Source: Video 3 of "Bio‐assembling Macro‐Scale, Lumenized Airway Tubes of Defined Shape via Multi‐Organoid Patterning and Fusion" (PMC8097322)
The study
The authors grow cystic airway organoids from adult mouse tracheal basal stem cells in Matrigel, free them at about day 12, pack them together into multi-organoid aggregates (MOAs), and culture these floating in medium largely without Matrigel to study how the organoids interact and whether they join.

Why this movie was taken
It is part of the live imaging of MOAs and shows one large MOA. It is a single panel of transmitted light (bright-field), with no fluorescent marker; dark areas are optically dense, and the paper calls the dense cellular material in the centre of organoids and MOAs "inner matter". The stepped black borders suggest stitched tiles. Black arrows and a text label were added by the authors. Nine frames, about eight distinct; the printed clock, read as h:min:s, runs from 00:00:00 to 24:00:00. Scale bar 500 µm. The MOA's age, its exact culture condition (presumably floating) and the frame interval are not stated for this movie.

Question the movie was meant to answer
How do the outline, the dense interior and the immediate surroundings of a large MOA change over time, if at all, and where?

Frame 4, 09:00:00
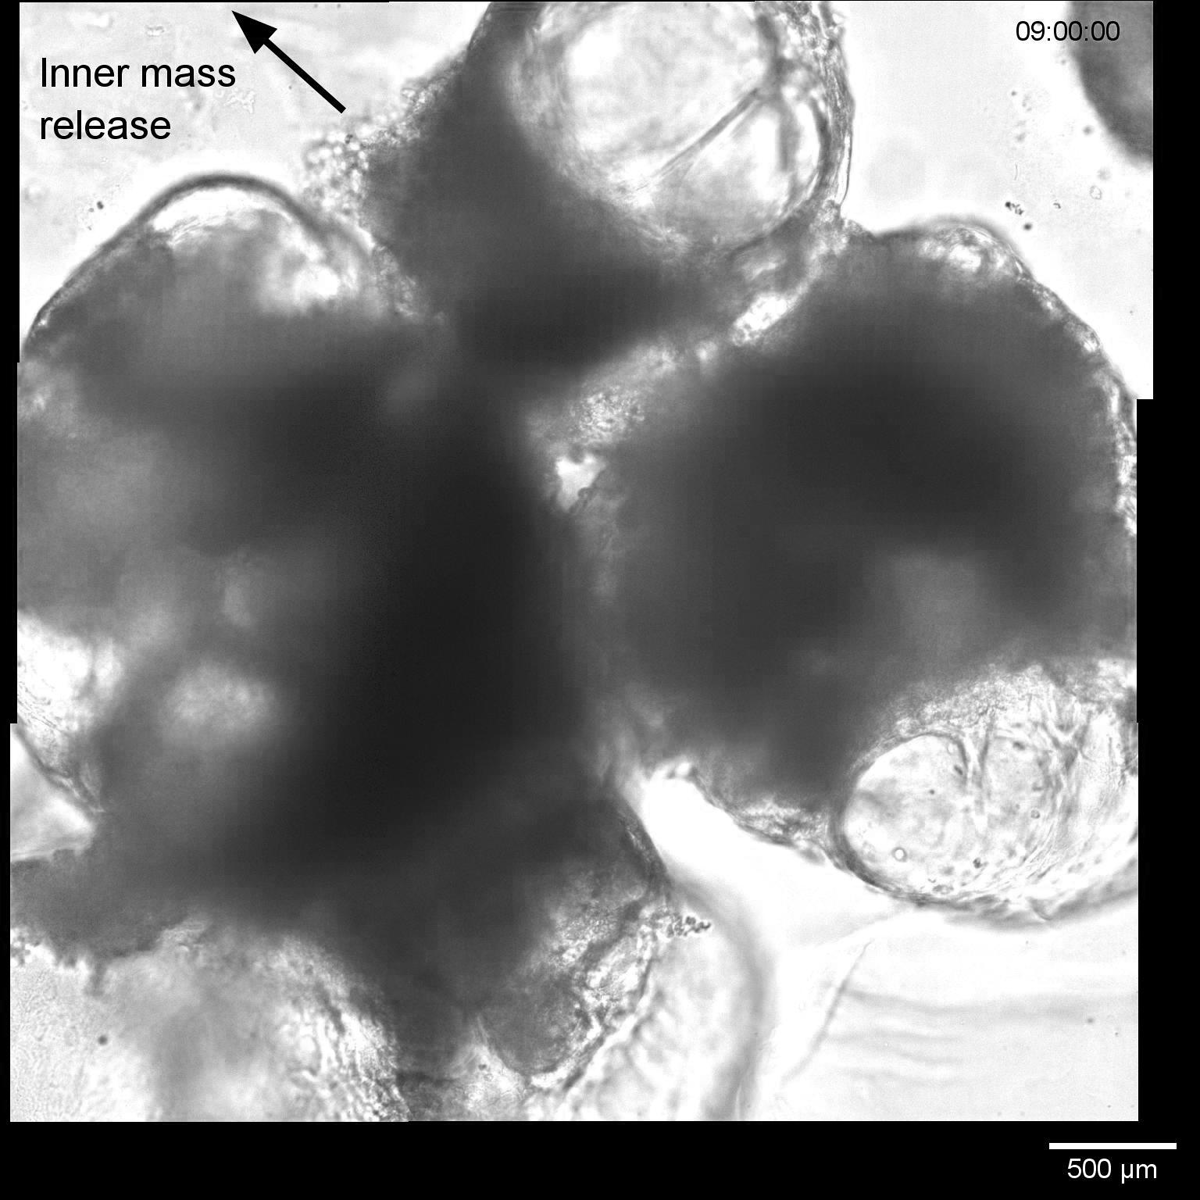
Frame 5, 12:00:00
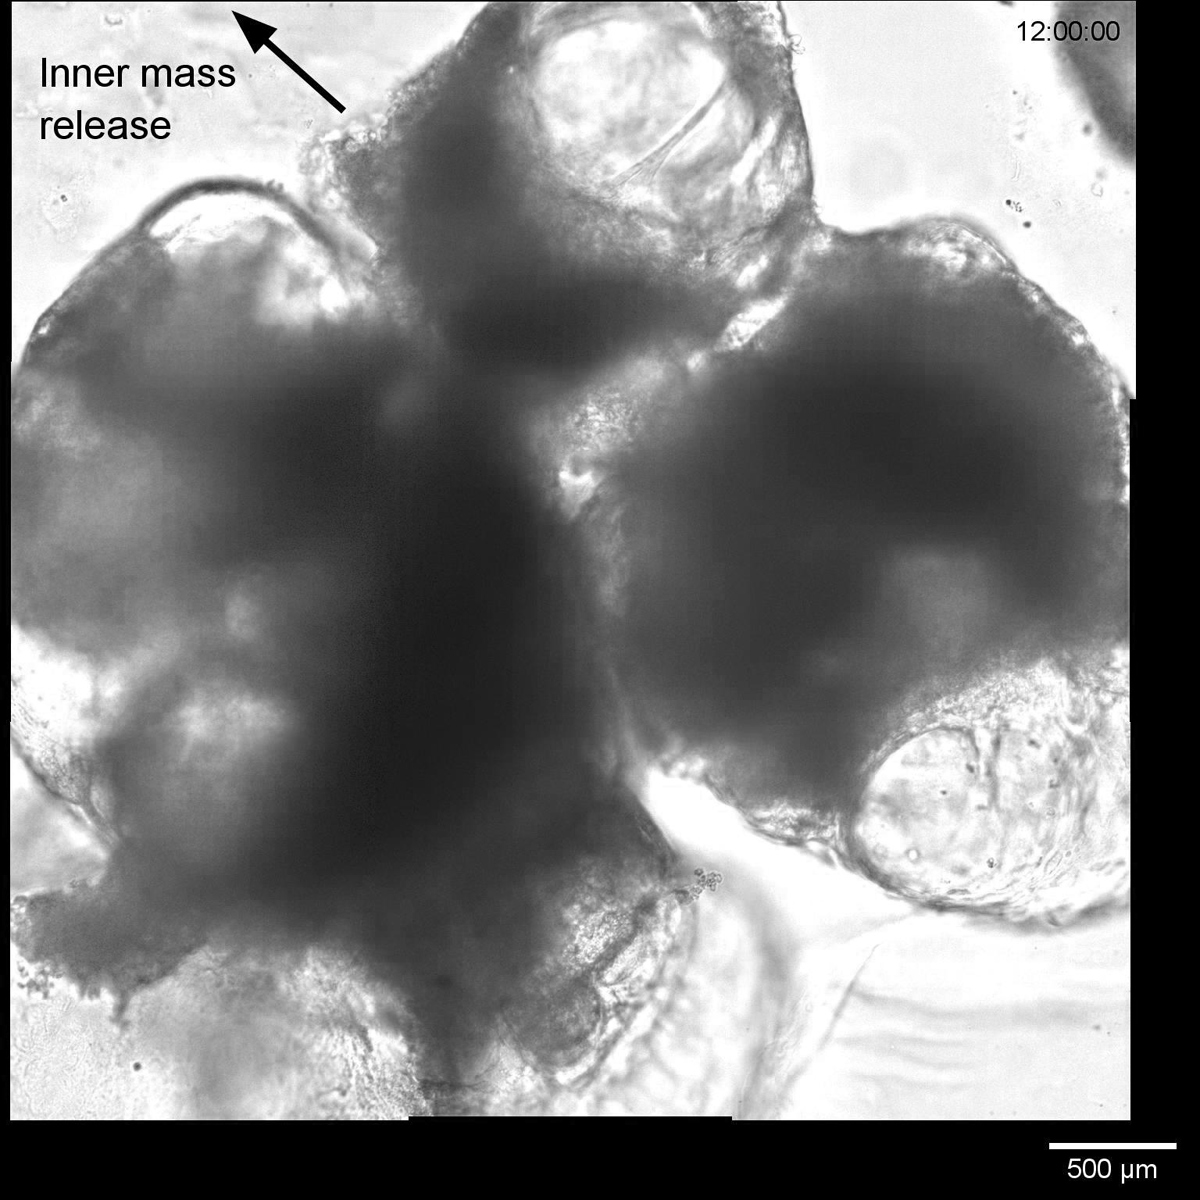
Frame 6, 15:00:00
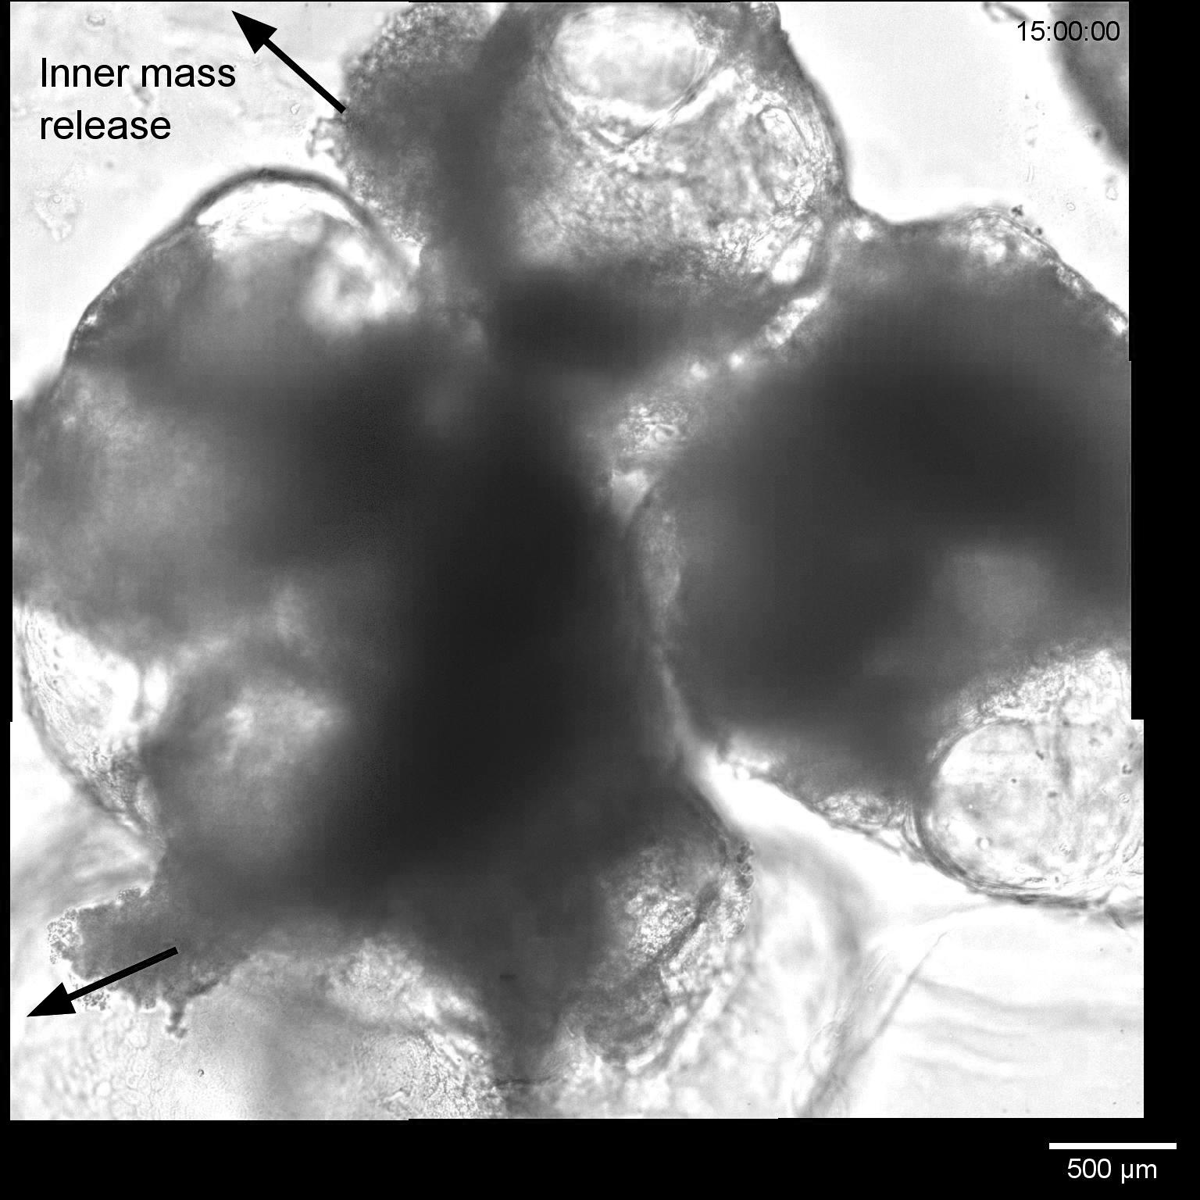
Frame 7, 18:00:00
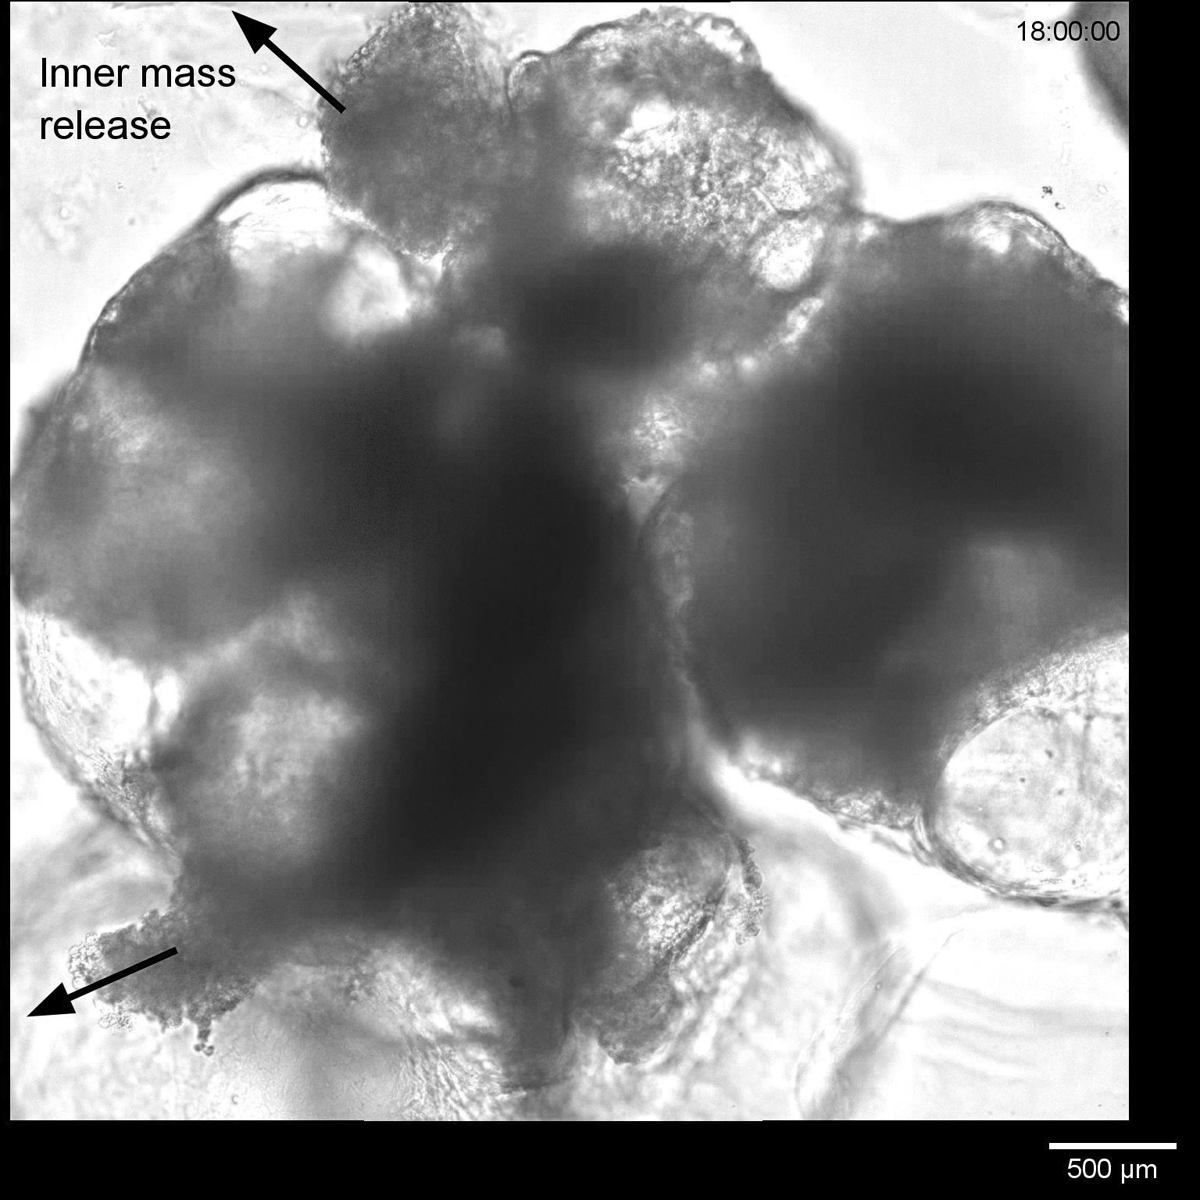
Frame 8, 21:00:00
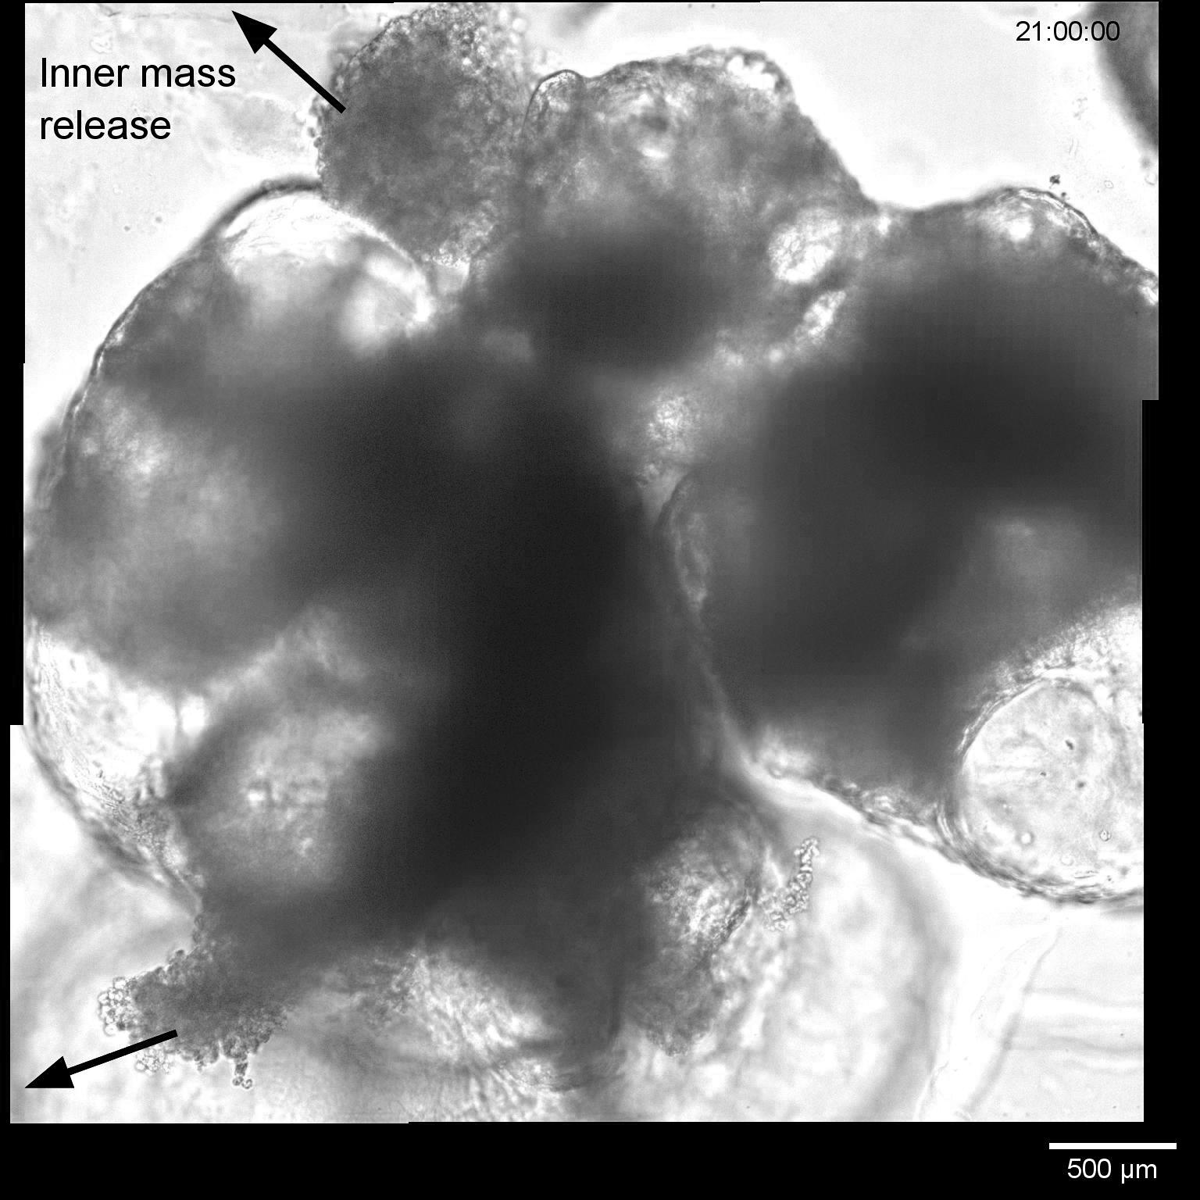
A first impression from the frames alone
Loss of dense material inside the upper lobe, growth of a mass outside and collapse of the adjacent cyst coincide in one episode. Seen: a bulge shows under the clinging grains at 9 h, and the cyst's free wall moves in by 12 h. A broad protrusion stands out by 15 h. By 18 h the dense column is pale grey and the cyst has almost no clear lumen. Established: a fluid-filled epithelial cyst collapses if it leaks, absorbs fluid or is squeezed. Inference: one mechanical event, such as a local wall breach or contraction, may both expel inner matter and drain the neighbouring lumen, which would mean the column and cyst are connected. Rolling of the lobe could shift all three edges together, and no opening is resolved.

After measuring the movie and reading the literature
Airway cyst deflates as cells spill out nearby
In a clump of fusing airway organoids, a clear fluid-filled cyst loses nearly all its visible open space between 9 and 18 hours, while a mass of cells grows on the far side of the same lobe; a leak could explain both, but no leak is seen.

The first reader's timing is right; the cause cannot be settled from these movies. No tracer, volume or visible opening is available, and across the two movies with labelled release, clear deflation accompanies 2 of 4 sites.

What is seen: for nine hours the upper lobe holds a wide clear cyst beside an opaque column, with grains already clinging outside. Traced clear lumen inside the field falls 23% from 9 to 12 h, 70% by 15 h, and cannot be traced at 18 h. The outside mass grows about eightfold from 9 to 18 h. The free wall moves about 110 px inward relative to a neighbouring notch. The column pales by 18 h, but the deep core stays equally dark, so loss of dense material is partial, and it began before the cyst shrank. The mass also grows 23% after the lumen is gone. A control cyst at lower right stays open (-5% at 18 h, -12% at 24 h), excluding general focus or exposure change. Tilt is less excluded: an internal fold shortens mostly between 6 and 9 h, before lumen area falls.

Video S4, at 15-min steps, gives one parallel: a clear lobe shrinks from 285 to 214 um between 01:45 and 02:45, and labelled cells first appear at 02:45 beside the other, denser lobe. Deflation starts before cells are seen, though cells may have emerged out of plane. Its second release, at 13:15, shows a large cell cloud with almost no change of outline, and the lower-left site of the main movie releases while its surroundings clear.

I favour a breach with fluid loss for this event (60%). That the cyst drained through the same breach as the cells is a minority possibility (30%), because the connection between column and cyst is untested. Separate events, contraction and tilt remain.

The source paper already names rupture sites and proposes that shell rupture releases fluid and consequently inner matter. Fig 3b(i) pictures this very collapse, unmarked; Fig S4 plots released area only. Rupture-driven deflation of single organoids is known (PMC7903752). The printed scale also looks doubtful, as the mass would be ten times the largest plotted in Fig S4, so only ratios are used. What is left is a coincidence in 2 of 4 releases that illustrates, but does not prove, the authors' stated mechanism. Injecting dextran into the cyst would decide it.

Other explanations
Percentages are my judgement.
1. Separate events: the cyst leaks or absorbs fluid by itself while release proceeds (about 20%). For: 2 of 4 releases lack deflation; single cystic organoids collapse alone; release precedes cyst loss here. Against: close timing in S3 upper and S4 first.
2. Contraction or compaction squeezes the lobe, with no breach first (about 12%). For: the column bulges at 9 h before the lumen shrinks; MOAs compact. Against: in S4 shrinkage starts at 01:45-02:00, before labelled cells at 02:45, though cells may have left out of plane. Contraction and breach could act together; untested.
3. Rolling or tilting alone (about 7%). For: 2D; the lobe drops into view; foreshortening could shorten the fold, and its length falls mainly in one step (6 to 9 h, 218 to 154 px), before lumen area falls, which fits tilt as well as deflation. Against: the free wall moves in relative to the notch and clear lumen is replaced by granular texture.
4. Focus, stitching or display artefact (about 1%): control cyst stays open; fine structure is sharp before and after.
Cell ingrowth may add to the granular filling at 15-24 h but would not by itself retract the wall.

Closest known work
PMC8097322 (source; opened, passages and figures): nearest. Same: proposes rupture, fluid loss and matter release, and pictures this event. Differs: does not mark or measure the cyst, or relate cyst size to release.
PMC7903752 (opened, keyword passages): pancreas and cholangiocarcinoma organoids inflate and suddenly collapse; the model has shell rupture, fluid outflow and deflation; fusing organoids open a joint lumen. Same: deflation. Differs: no cell expulsion tied to it in the passages read.
PMC12807866, PMC12238380, PMC6773445 (not opened, search abstracts only): pressure or permeability control of lumens; no expulsion in the parts seen.
Left as new: a time-resolved coincidence of cyst deflation with release at 2 of 4 labelled sites.

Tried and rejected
Whole-frame registration: left-lobe shifts of zero may lock to borders. Automatic S4 outline merged with released cells, so its area fall of 177,000 to 140,000 px (01:30 to 02:45) is only supportive, and its later rise is contaminated. Automatic S4 lobe-edge detector failed at the top edge; hand-read heights were used. Bright-pixel counts in the upper-lobe box mix lumen and background: 45,200, 48,900, 51,100, 45,200, 43,700, 48,500, 34,200, 28,900, 40,300, not a clean fall through 15 h. My earlier reading that release stops when the lumen is gone was dropped: the mass still grows 23% from 18 to 21 h. Absolute areas were dropped because the scale is doubtful. Testing S4's second release as a repeat came out negative.

